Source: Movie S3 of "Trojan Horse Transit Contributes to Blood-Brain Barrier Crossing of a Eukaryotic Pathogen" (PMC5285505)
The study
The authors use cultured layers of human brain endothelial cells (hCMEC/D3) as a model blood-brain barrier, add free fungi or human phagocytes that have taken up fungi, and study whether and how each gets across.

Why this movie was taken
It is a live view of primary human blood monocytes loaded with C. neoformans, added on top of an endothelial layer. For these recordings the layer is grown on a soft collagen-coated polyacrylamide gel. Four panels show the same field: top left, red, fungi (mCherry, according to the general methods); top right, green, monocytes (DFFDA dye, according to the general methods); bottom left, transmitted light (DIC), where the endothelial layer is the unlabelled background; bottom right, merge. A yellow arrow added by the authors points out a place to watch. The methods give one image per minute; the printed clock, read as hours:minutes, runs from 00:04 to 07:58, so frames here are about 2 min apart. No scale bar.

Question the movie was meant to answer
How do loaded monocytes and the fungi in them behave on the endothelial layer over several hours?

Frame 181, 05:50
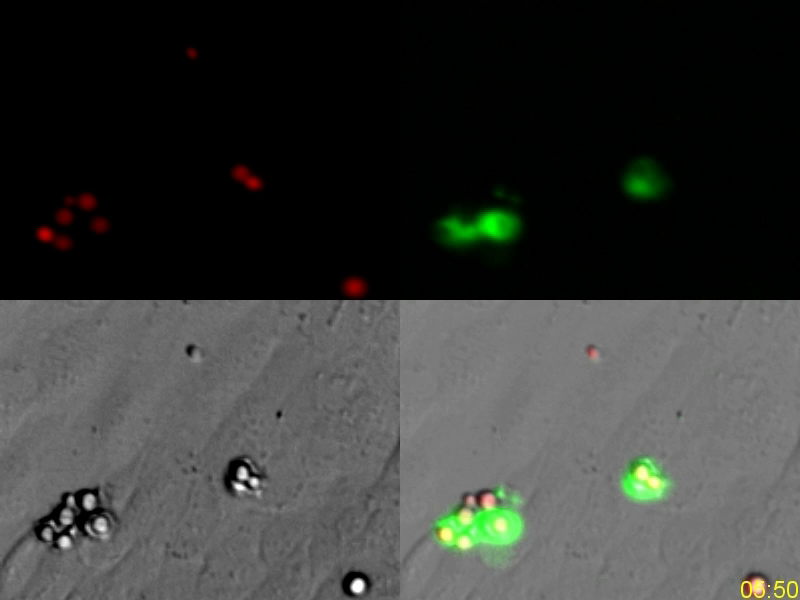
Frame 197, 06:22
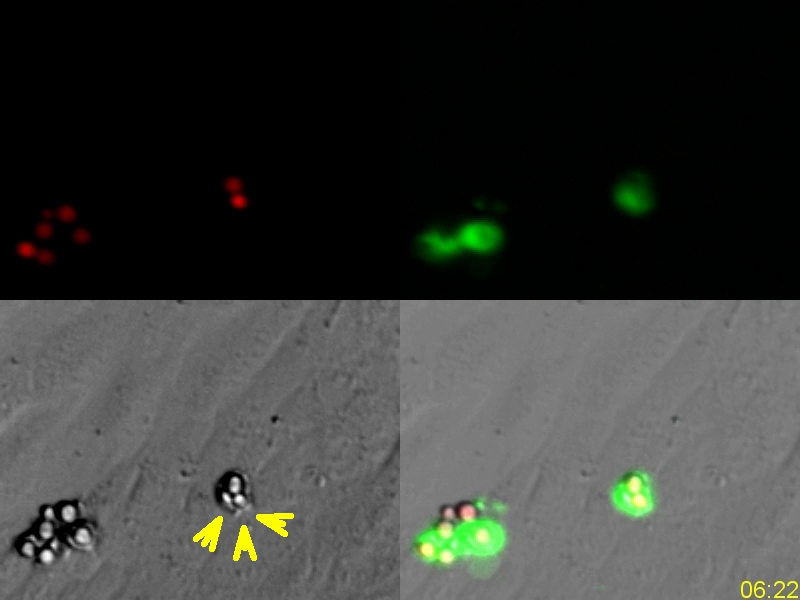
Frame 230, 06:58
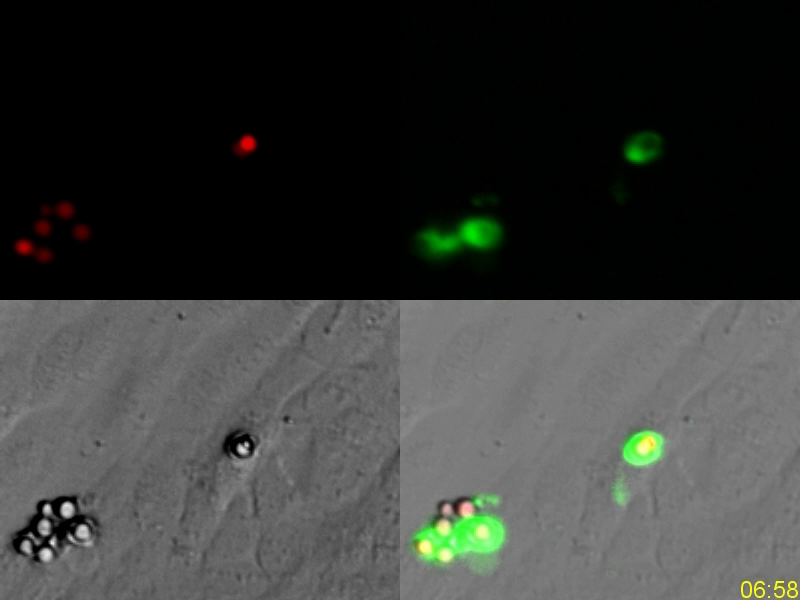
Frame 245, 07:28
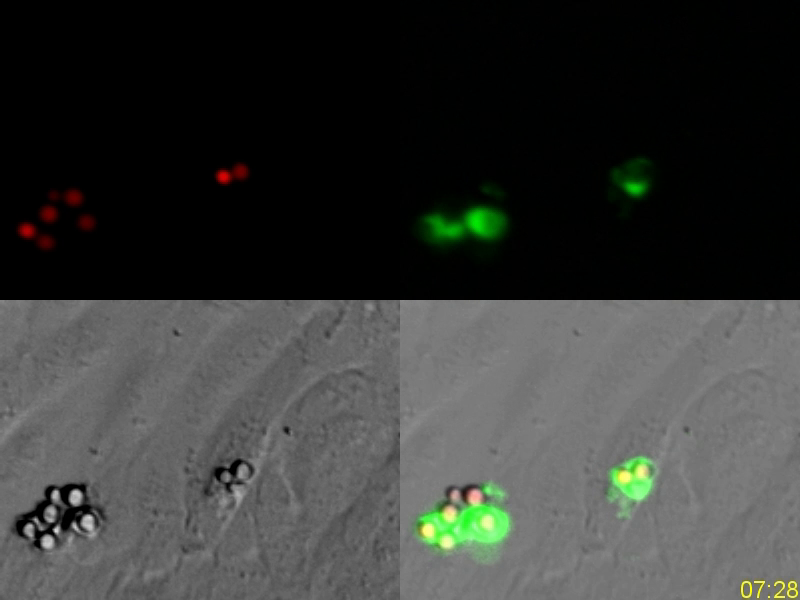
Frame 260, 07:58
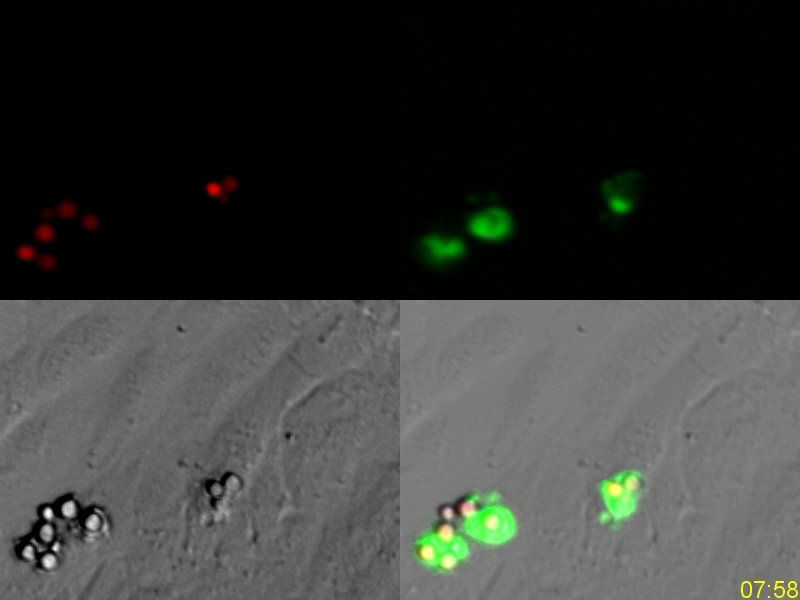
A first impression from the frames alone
Cell backs off by about one diameter from its protrusion site, leaves a weak DFFDA strand there, then returns and flattens near it. Seen: lobe and arrowheads at 06:22; cell body displaced with a faint separate DFFDA patch near the old site at 06:44-06:58; body back near the patch by 07:12 and flattened beside it by 07:28; patch shortened by 07:58. Inference: the strand could be a foot already lodged in or under the endothelium, dim because it is thin or out of focus, later pulling the body in. That differs from the usual picture of a cell crawling forward into a gap. It could also be a stuck tail or shed membrane that the cell met again.

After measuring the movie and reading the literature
Loaded monocytes back off, then return and flatten
In both movies where a fungus-carrying monocyte flattens on a blood-brain-barrier model (2 of 2 cells), the cell first moves about one cell-width away from where it was active and then comes back, but only one of the two leaves a visible dyed piece of itself behind.

The first reader's sighting holds, and half of it repeats. In Movie S3 the arrowed monocyte, six hours after settling, becomes active at its lower edge, moves 57 px away after drift correction (about two green-core diameters) and then returns. Frames 198-210 are an inserted freeze, not a hidden jump. In Movie S2 the arrowed monocyte also moves out and back, by 45 px or about one core diameter, measured against debris that stays put. I first missed this by eye. So 2 of 2 flattening cells reverse just before flattening. Among 11 tracks in three movies their returns are the largest for their size, 1.3 and 0.93 diameters against 0.03-0.6. Two cells that did not flatten reached 0.6, one of them the stalled S7 cell, so the difference is of degree.

The strand does not repeat. In S3 a dim piece is drawn from the lower edge, stays in the old footprint in every frame from 218 on, and is some 20 times background. In S2 nothing separate is visible at far greater sensitivity, and S7 has none. The S3 link exceeds control directions before and after the widest separation but equals them at frames 225-227.

This counts against the proposed mechanism. The S2 cell returned without any visible strand, so a strand is not required. That the S3 piece lay under the endothelium is untested for want of z information, and pulling is untested for want of any perturbation. An apical tail or shed membrane remains plausible; similar tails occur on other monocytes here without crossing. Nearby debris recoil explains at most a fifth of the S3 movement.

In both cells refractility drops while the body is still displaced, and the cell then continues back toward the active site. The simplest account is a turn-around: the rounded cell backs off, then flattens while moving back, with a piece left adherent in one case. Crossing itself rests on refractility and the authors' reading.

The paper uses both events as Fig 5B and 5C and calls panel 3 a transcellular pore. By their clocks those panels fall in the displaced phase, and the recentred 5C crop hides the shift. Neither the passages read nor Fig S2 reports reversal or a strand.

Reversal before going under is described for neutrophils, as are repeated attempts and stuck tails on similar gels. What remains new is the case: two fungus-loaded monocytes on brain endothelium, with a retained piece in one.

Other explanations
1. Apical stuck tail or retraction fibre, and the return is ordinary crawling (~0.35; overlaps the best explanation). For: dim tails trail other S3 monocytes with no crossing (frames 67-126). Against: flattening occurs next to it, and the reversal is the largest or second largest of 11 tracks.
2. Membrane shed and met again in S3 (~0.25). For: bridge at control level at 225-227; free green fragments elsewhere. Against: bridge above all controls before and after; the patch approaches ~16 px and later travels with the cell.
3. Lodged foot pulls the body in (~0.15). For: strand and body converge; Fig 5D shows such a geometry in a fixed cell. Against: absent in S2, tether gap, no z; the strand itself shifts, so it is not a fixed anchor.
4. Endothelial or gel movement carries the cell (~0.1). For: debris recoils ~10 px in S3, about a fifth of the excursion. Against: in S2 two debris spots stay within ~3 px while the cell moves 45 px.
5. Surface spreading without crossing (~0.25, compatible with 1-3). Refractility is the only sign of crossing here.
6. Chance wandering (~0.2). For: 2 non-flattening cells reach 0.6 diameter. Against: 2 of 2 flattening cells rank first and second and the timing is immediately before flattening.
7. Freeze, splice, drift, compression or bleed-through (<0.03): excluded by checks.

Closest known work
NEAREST OPENED: PMC8437435 (by keyword): about 40% of neutrophils reach and cross on top of a junction, turn around and exit by moving underneath the endothelial cell they had crawled on, citing earlier monocyte work. Same: reversal just before going under. Differs: neutrophils, flow, peripheral endothelium, junctions; no piece left behind in the passages read.
PMC3634075 (opened): neutrophils on HUVEC on polyacrylamide gel; repeated attempts with movement between them, a sub-endothelial protrusion that fails before success (ML-7), stuck tails that are pulled through or shed. Differs: apical tail, drug-treated, seconds to minutes.
PMC6051341 (opened by keyword): monocyte pseudopod below, uropod above. Differs: no retreat in the passages read.
PMC5730104 (opened by keyword): same group's review; pore crossing only.
PMC5285505: source, opened.
Listed but not opened: PMC10431918, PMC13694715 (uropod detachment), PMC11473597 (migrasomes), PMC4504024 (reverse transmigration), PMC8121105 (T cells at brain tricellular junctions).
LEFT AS NEW: the reversal in fungus-loaded primary monocytes on brain endothelium, 2 of 2 cells; the strand in 1 of 2; and that the published 'pore' stills fall in the displaced phase.

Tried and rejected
- My own first statement that S2 shows no retreat was WRONG: it came from looking at stills. Debris-referenced tracking shows 45 px out and back.
- Strand as a general feature: not found in S2 (averaged images down to 2.2 grey levels) or S7.
- Continuous tether in S3: not shown at 225-227, against rotated controls.
- Drift, freeze or riding on the layer: rejected as main cause.
- 'Strand shortens by 07:58': not supported.
- Uniqueness of reversal: the other 9 tracks give return/diameter 0.03-0.6; two of them 0.6 without flattening (S7 arrowed cell; second S2 cell), so only a difference of degree. These tracks use global drift correction and differing intensity thresholds, so ratios are approximate.
- First strand segmentation merged objects; replaced.
- Ten literature searches, titles and abstracts of open papers only; absence is weak evidence.

